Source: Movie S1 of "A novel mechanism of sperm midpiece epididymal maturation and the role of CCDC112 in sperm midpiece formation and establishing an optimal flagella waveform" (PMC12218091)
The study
The authors use a Ccdc112 loss-of-function mouse line to test what the coiled-coil protein CCDC112 does in male fertility, sperm tail structure, motility and metabolism.

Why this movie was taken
It is a representative recording of the flagellar waveform for comparison between genotypes. It shows a motile mouse sperm from the cauda epididymis, tethered by its head, in modified TYH medium. From file order this is most likely the wild-type (Ccdc112 WT/WT) sperm, but no label in the frames confirms it. Single panel, dark-field microscopy with a 20x objective; no fluorescent marker, so brightness is scattered light. For analysis the paper set the head at 6.3 µm, the midpiece at 22.4 µm and the principal piece at 80 µm. Methods give 250 frames per second over 1000 frames (4 s), whereas the legend says 4.5 s; only about half of the frames in this file are distinct. No clock or scale bar.

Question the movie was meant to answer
How does the flagellum bend along its length, and how regular is its beat over time?

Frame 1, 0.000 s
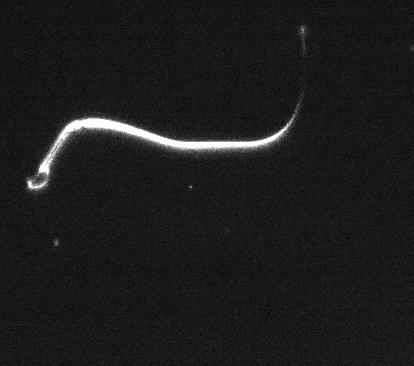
This is a single mouse sperm held by its hook-shaped head, so the work of its flagellum appears as bending rather than forward swimming. Inside the tail, dynein motors on the 9+2 axoneme use ATP to slide neighbouring microtubule doublets. Structural links and anchoring at the base turn sliding into bends, which in motile sperm normally travel tipward as dynein activity alternates between opposite sides. Mitochondria wrap the midpiece, while the principal piece carries a fibrous sheath that holds glycolytic enzymes; outer dense fibres stiffen both and taper distally. The experiment asks whether losing CCDC112 alters the shape or regularity of this beat. Nothing in the frames identifies this cell's genotype. The paper's companion recording carries the lower file number and wild type is listed first, so this cell may well be the knockout.

The flagellum is now caught in an asymmetric S-shape. It turns sharply in the distal midpiece, then curves the opposite way along the principal piece, most tightly toward the distal end. Opposed bends along one tail suggest that different segments are in different phases of the beat, although one frame cannot show propagation. The tail scatters less light distally, consistent with its taper, though the faint end may also lie out of focus. Beat frequency and regularity remain unknown.

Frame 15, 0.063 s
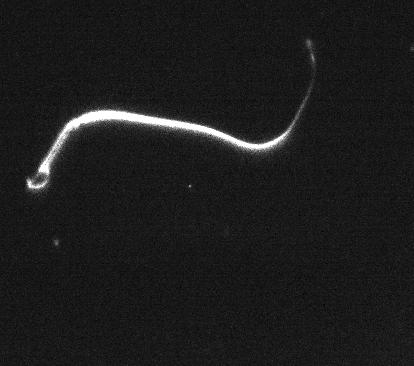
The flagellum is propagating bends toward its tip, which the first frame could not establish. The bend near the distal end runs out into the faint terminal segment, while the next bend of the same direction tightens in the principal piece and follows it. Scaled to the known segment lengths, this second bend covers roughly 25 µm, about 400 µm/s if the time base holds. Behind it, an opposite shoulder appears as the proximal principal piece straightens. Dynein-driven sliding is probably switching sides successively along the axoneme, each segment slightly later than the one before.

The head stays fixed and the midpiece keeps its sharp angle, softening only slightly beyond it. Curvature therefore changes much more distally. A standing bias in dynein activity or intrinsic curvature, with stiff outer dense fibres, could explain this, as could constraint from the tether. The midpiece has not reversed, so no full beat has been seen yet and regularity is still untested.

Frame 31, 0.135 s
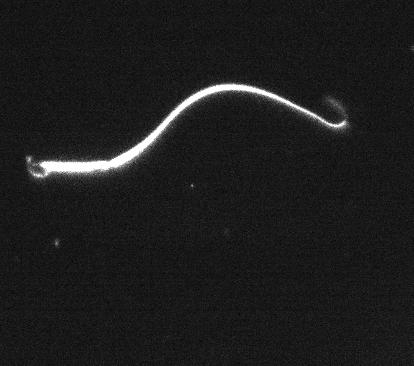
The flagellum is switching its proximal bend to the opposite direction while the old bend travels tipward. The midpiece unbends and swings at its base, then a shallower reverse bend forms near its far end, where a small step in thickness probably marks the annulus at the start of the principal piece. This fits dyneins on the opposing side of the axoneme becoming dominant proximally while distal segments still carry the previous phase. The midpiece itself stays almost straight, perhaps because its outer dense fibres and mitochondrial sheath resist bending.

The old bend moves about 35 µm into the principal piece, very roughly 500 µm/s, and the bend ahead of it reaches the thin distal tail, which curls into a hook. Uneven steps between frames may reflect duplicated frames.

The earlier standing bend in the midpiece was therefore at least partly a pause in the beat, and the tethered head pivots rather than staying fully fixed. No full cycle has closed yet.

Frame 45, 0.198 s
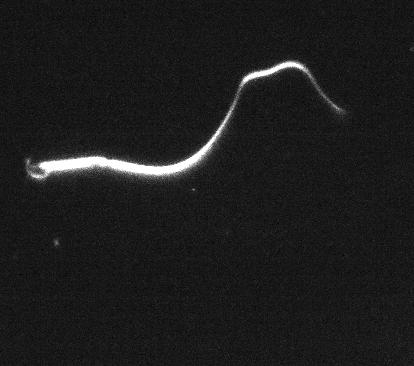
The flagellum now completes its second proximal reversal while the reverse bend made earlier travels tipward. The midpiece first swings further in the reverse direction, then back past the angle it held at 0.135 s, and a shallow bend of the original direction appears just on the head side of the annulus. This fits dynein dominance returning to the first side of the axoneme. The reverse bend leaves the annulus and moves roughly 20 µm into the principal piece, about 300 µm/s if the time base holds, and spreads along more of the tail as it goes.

Ahead of it, the older bend splits into two corners around a flattened, slightly dipped stretch, as the terminal hook disappears. The proximal corner looks almost like a kink where dim tail meets bright, so out-of-plane bending seen in projection is a likely cause, although local curvature could contribute.

The midpiece is still about 50° short of the steep angle it held at the start, so the first cycle is far from closed and its period must be well over 0.2 s.

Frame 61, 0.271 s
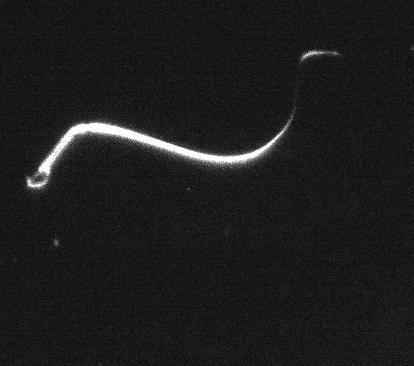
The flagellum is building its next bend of the original direction in place before sending it tipward. The midpiece swings steadily about its base, and the shallow angle near the probable annulus sharpens to a steep corner just on its head side, with little net movement along the tail. Dyneins on the first side probably keep adding sliding here until the bend is released. The outer dense fibres and mitochondrial sheath keep the rest of the midpiece almost straight.

The reverse bend keeps moving through the principal piece, very roughly 20 µm, while the older bend shrinks into the terminal segment. Growing and travelling bends thus coexist on one axoneme.

The steep stretch between them almost vanishes. Because the midpiece also looks thinner when steep, angle-dependent scattering may explain the earlier dim stretch as well as out-of-plane bending.

The angled midpiece and S-shape resemble the start, but the midpiece is still about 5° short and rising, so the first cycle takes slightly more than 0.27 s (under 3.7 Hz if the time base holds). One cycle cannot test regularity.

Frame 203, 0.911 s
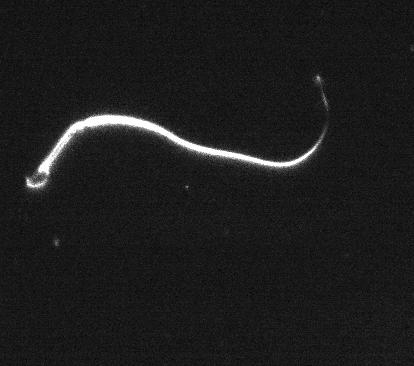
The flagellum is still beating with a similar waveform. Proximal dynein activity keeps switching sides, with no sign of weakening. The cycles completed since the first note of posture recurrence last about 0.26–0.30 s (3.3–3.8 Hz if the time base holds), the latest about 0.27 s. The midpiece again swings out and back through roughly 65–70°, carrying the head with it, and the bend of each direction still travels tipward along the principal piece.

The beat is consistently asymmetric. The bend of the original direction reaches about 65° and sits in the distal midpiece; the reverse bend reaches only about 30° and sits just beyond the annulus, deepening as it travels. The midpiece also holds its steep angle while the proximal principal piece is already rounding into a travelling bend, as it did at the start. Distal doublets therefore probably continue the bend before the opposing dyneins unbend the base.

The terminal tail repeats less exactly and now turns inward to a bright point, perhaps an end-on segment, suggesting out-of-plane motion. Waveform is thus more reproducible proximally, while timing varies slightly over these few cycles.

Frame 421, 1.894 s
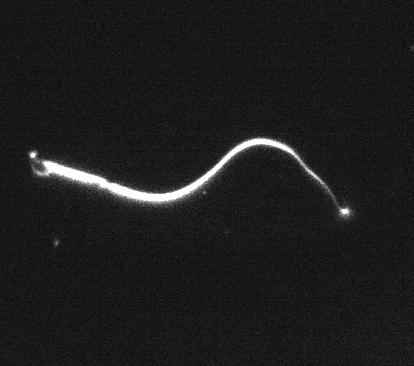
The flagellum is still beating after another second with the same asymmetric bends, so ATP supply and dynein switching show no sign of failing, but one proximal reversal is delayed. The distal midpiece keeps its original-direction bend for roughly 0.1 s near 1.7 s. This bend then starts to relax while the midpiece has turned only slightly, and the midpiece swings through to the reverse side in about 0.08 s. Sliding strain, or resistance from the stiff base, probably builds during the hold until the opposing dyneins take over together.

As the hold ends, the older reverse bend in the principal piece splits in two, with a small opposed bend between the parts, before running off the tip. The head turns with the midpiece as one unit, showing a bright point that is probably its hook tip.

This cycle lasts about 0.34 s, against 0.26–0.28 s for those just before it. Bend shape is therefore steadier than timing. The middle of the midpiece swing has also begun to turn toward the reverse side since about 1.1 s, by roughly 15°, although the bends at the annulus stay the same size. The whole cell is probably rotating slightly on its tether.

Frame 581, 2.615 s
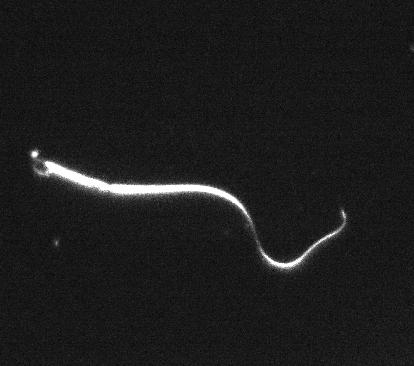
The flagellum is still beating with the same asymmetric bends, but the whole cell has rotated on its tether. The middle of the midpiece swing has moved about 25° further toward the reverse side since 1.9 s. The bends at the annulus have kept their size, roughly 65° in the original direction and 30–35° in reverse, and the head has turned with the midpiece. A rotating attachment therefore explains the shift better than a new dynein bias. Tethered mouse sperm with asymmetric beats are known to spin about their attachment (PMC4354980).

After 0.27 s the midpiece is back at nearly the same angle, so the period is about 0.27 s (3.7 Hz if the time base holds), shorter than the delayed 0.34 s cycle at 1.9 s. Dynein switching shows no visible fatigue. The midpiece pauses only briefly at either end of its roughly 70–80° swing, so the earlier hold is not a fixed part of the beat.

The reverse bend again splits mid-tail: its distal part runs off the tip while its proximal part steepens and follows. New sliding from the midpiece may be meeting the thinner, more flexible principal piece there, though out-of-plane bending could mimic a split.

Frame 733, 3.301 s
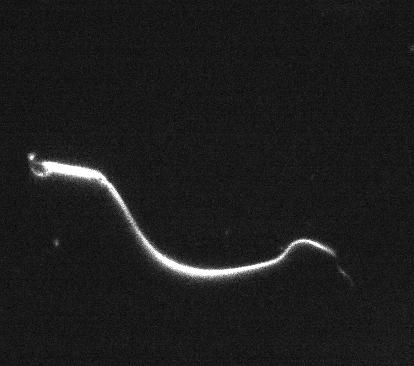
The flagellum keeps the same waveform, but this beat is a little longer than the one at 2.6 s, so dynein switching varies in timing while the bends stay alike. After 0.27 s the midpiece is still about 20° short of its starting angle, and the travelling reverse bend lags with it, so the whole beat is late and its period is about 0.31 s (3.3 Hz if the time base holds). That lies within the earlier spread of roughly 0.24–0.34 s, so it does not by itself show falling ATP turnover.

The swing remains about 70°, so bend size has not fallen with rate, and its middle stays on the reverse side without turning further. The reverse bend again splits in mid-tail before its proximal part tightens into a narrow U, making this a recurrent part of the beat.

At its steepest, the midpiece resolves into two thin edges, probably the sides of its mitochondrial sheath. This supports angle-dependent scattering as one cause of dimming.

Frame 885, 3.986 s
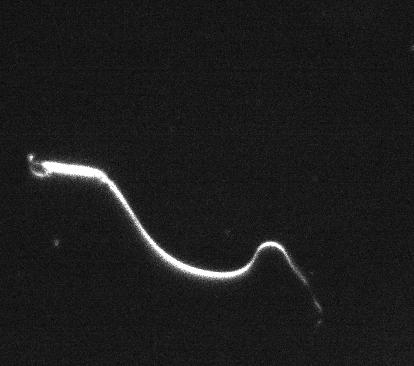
The flagellum has delayed one proximal reversal again, lengthening this beat to about 0.38 s (2.6 Hz if the time base holds), the longest yet, without losing its waveform. The extra time is spent with the original bend in place: the distal midpiece holds a 60–70° bend for about 0.17 s, while the midpiece turns slightly, stalls near 3.7 s, then turns a little further before release. Once the reversal comes, the midpiece swings through about 75° and turns back quickly on the reverse side, as usual. The side of the axoneme that ends the original bend therefore probably has the less reliable switch.

During the hold, two small bends of the original direction appear in turn in mid-tail, splitting the reverse bend, and run toward the tip while the base has not yet reversed. Mid-tail dyneins may be switching early, or the base may be making incomplete attempts at reversal.

At nearly the same midpiece angle as at 3.301 s, the distal bend is tighter and nearer the head. Base and distal tail are therefore not rigidly locked in phase.

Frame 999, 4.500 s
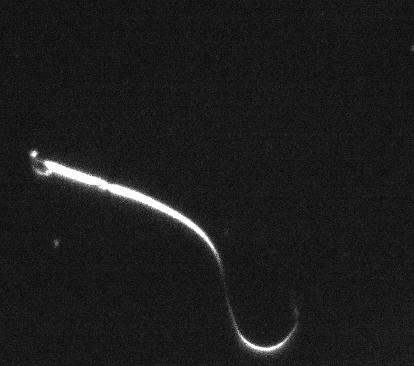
The flagellum keeps its asymmetric bend sequence but delays another proximal reversal, so the dynein switch varies in timing without the beat stopping. The midpiece stays on its original-bend side for about 0.17 s, wavering by about 6°, then turns back through about 40° in the last 0.06 s. Only then does the original bend leave the annulus, moving very roughly 25–30 µm along the principal piece and leaving the annulus nearly straight. The waver coincides with a small extra bend in mid-tail, which splits the reverse bend before its proximal part forms a U; it may be an incomplete attempt at reversal. This again suggests that sliding strain builds behind the stiff base until the opposing dyneins take over.

The 3.986 s posture recurs at about 4.25 s, so that cycle took about 0.27 s, right after the 0.38 s one. The current reversal then comes about 0.37 s after the previous one, with the midpiece still swinging toward the reverse side as the recording ends. Short and long cycles thus follow each other, which argues against steady slowing from falling ATP turnover.

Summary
This flagellum repeatedly forms opposed bends near the annulus and sends them tipward, without stopping in 4.5 s. Probably, dyneins on alternating sides of the axoneme slide the doublets, each segment slightly later than the one before. Most of the midpiece stays almost straight and rocks with the head as one stiff unit about the tether. The original bend forms in the distal midpiece and reaches about 65°; the reverse bend forms just beyond the annulus and reaches only about 30°. The hook's position suggests that the original bend is the anti-hook one. Bends travel at very roughly 350–500 µm/s, faster distally.

The 14 intervals between reverse-side extremes average about 0.29 s (3.5 Hz, or 3.9 Hz if the recording lasted 4 s) and range from about 0.24 to 0.38 s. Long cycles end near 1.9 and 3.9 s, an unfinished one ends the recording, and short ones follow the first two, so there is no steady slowing. The swing remains about 65–83°, but its centre turns toward the reverse side.

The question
The movie answers this in projection for one cell. Bending is concentrated near the annulus and in the principal piece, opposed bends coexist there (0.000, 0.911 s), and the reverse bend can tighten distally into a U (3.15, 4.500 s). Bend order is highly repeatable; timing is only moderately regular, with cycle length varying by about 13%. Almost all of that variation lies in one half of the beat: the original-bend phase lasts about 0.14–0.28 s, the reverse phase a nearly constant 0.11 s.

The paper's companion recording differs. That midpiece curves smoothly beside the head in both directions, and its cycle, about 0.30 s, varies by only 6%. Which cell is wild type is not stated in either movie. The companion has the lower file number and wild type is listed first, so this stiff, less regular sperm may well be the knockout; an inflexible midpiece is a known motility defect in other mutant mice (PMC8536318). One cell of each cannot establish CCDC112's role. Tethered wild-type mouse sperm elsewhere average about 7 Hz, with large cycle-to-cycle variation (PMC8159377), so conditions clearly matter. Faint segments prevent tracing of the far tail or three-dimensional shape, and the time base limits exact rates.

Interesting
1. The base reverses reliably out of the reverse bend but sometimes lingers in the original bend, for up to about 0.17–0.18 s. Distal bends keep moving during these holds, and motion between sampled frames is smooth, so duplicated frames do not explain them. One direction of dynein switching may have a less reliable threshold. I am confident of the asymmetry, but not its cause. Dwell times across many sperm of both genotypes, with altered ATP or calcium, would test this.

2. The swing's centre rotates roughly 40°, mostly between 1.1 and 2.7 s, while the bends at the annulus keep their size and the head turns with the midpiece. The cell therefore probably rotates on its tether, as asymmetrically beating tethered mouse sperm do (PMC4354980), rather than changing its bend bias. Firmer attachment should abolish the rotation.

3. The travelling reverse bend repeatedly splits in mid-tail, most clearly from 1.7 s on. Extra bends accompany the long holds, two of them in the hold near 3.7 s and one with a waver of the midpiece near 4.35 s. They could be incomplete reversals or local dynein reactivation, but out-of-plane bending could mimic them. I am moderately confident they recur. High-speed three-dimensional imaging would separate these explanations.

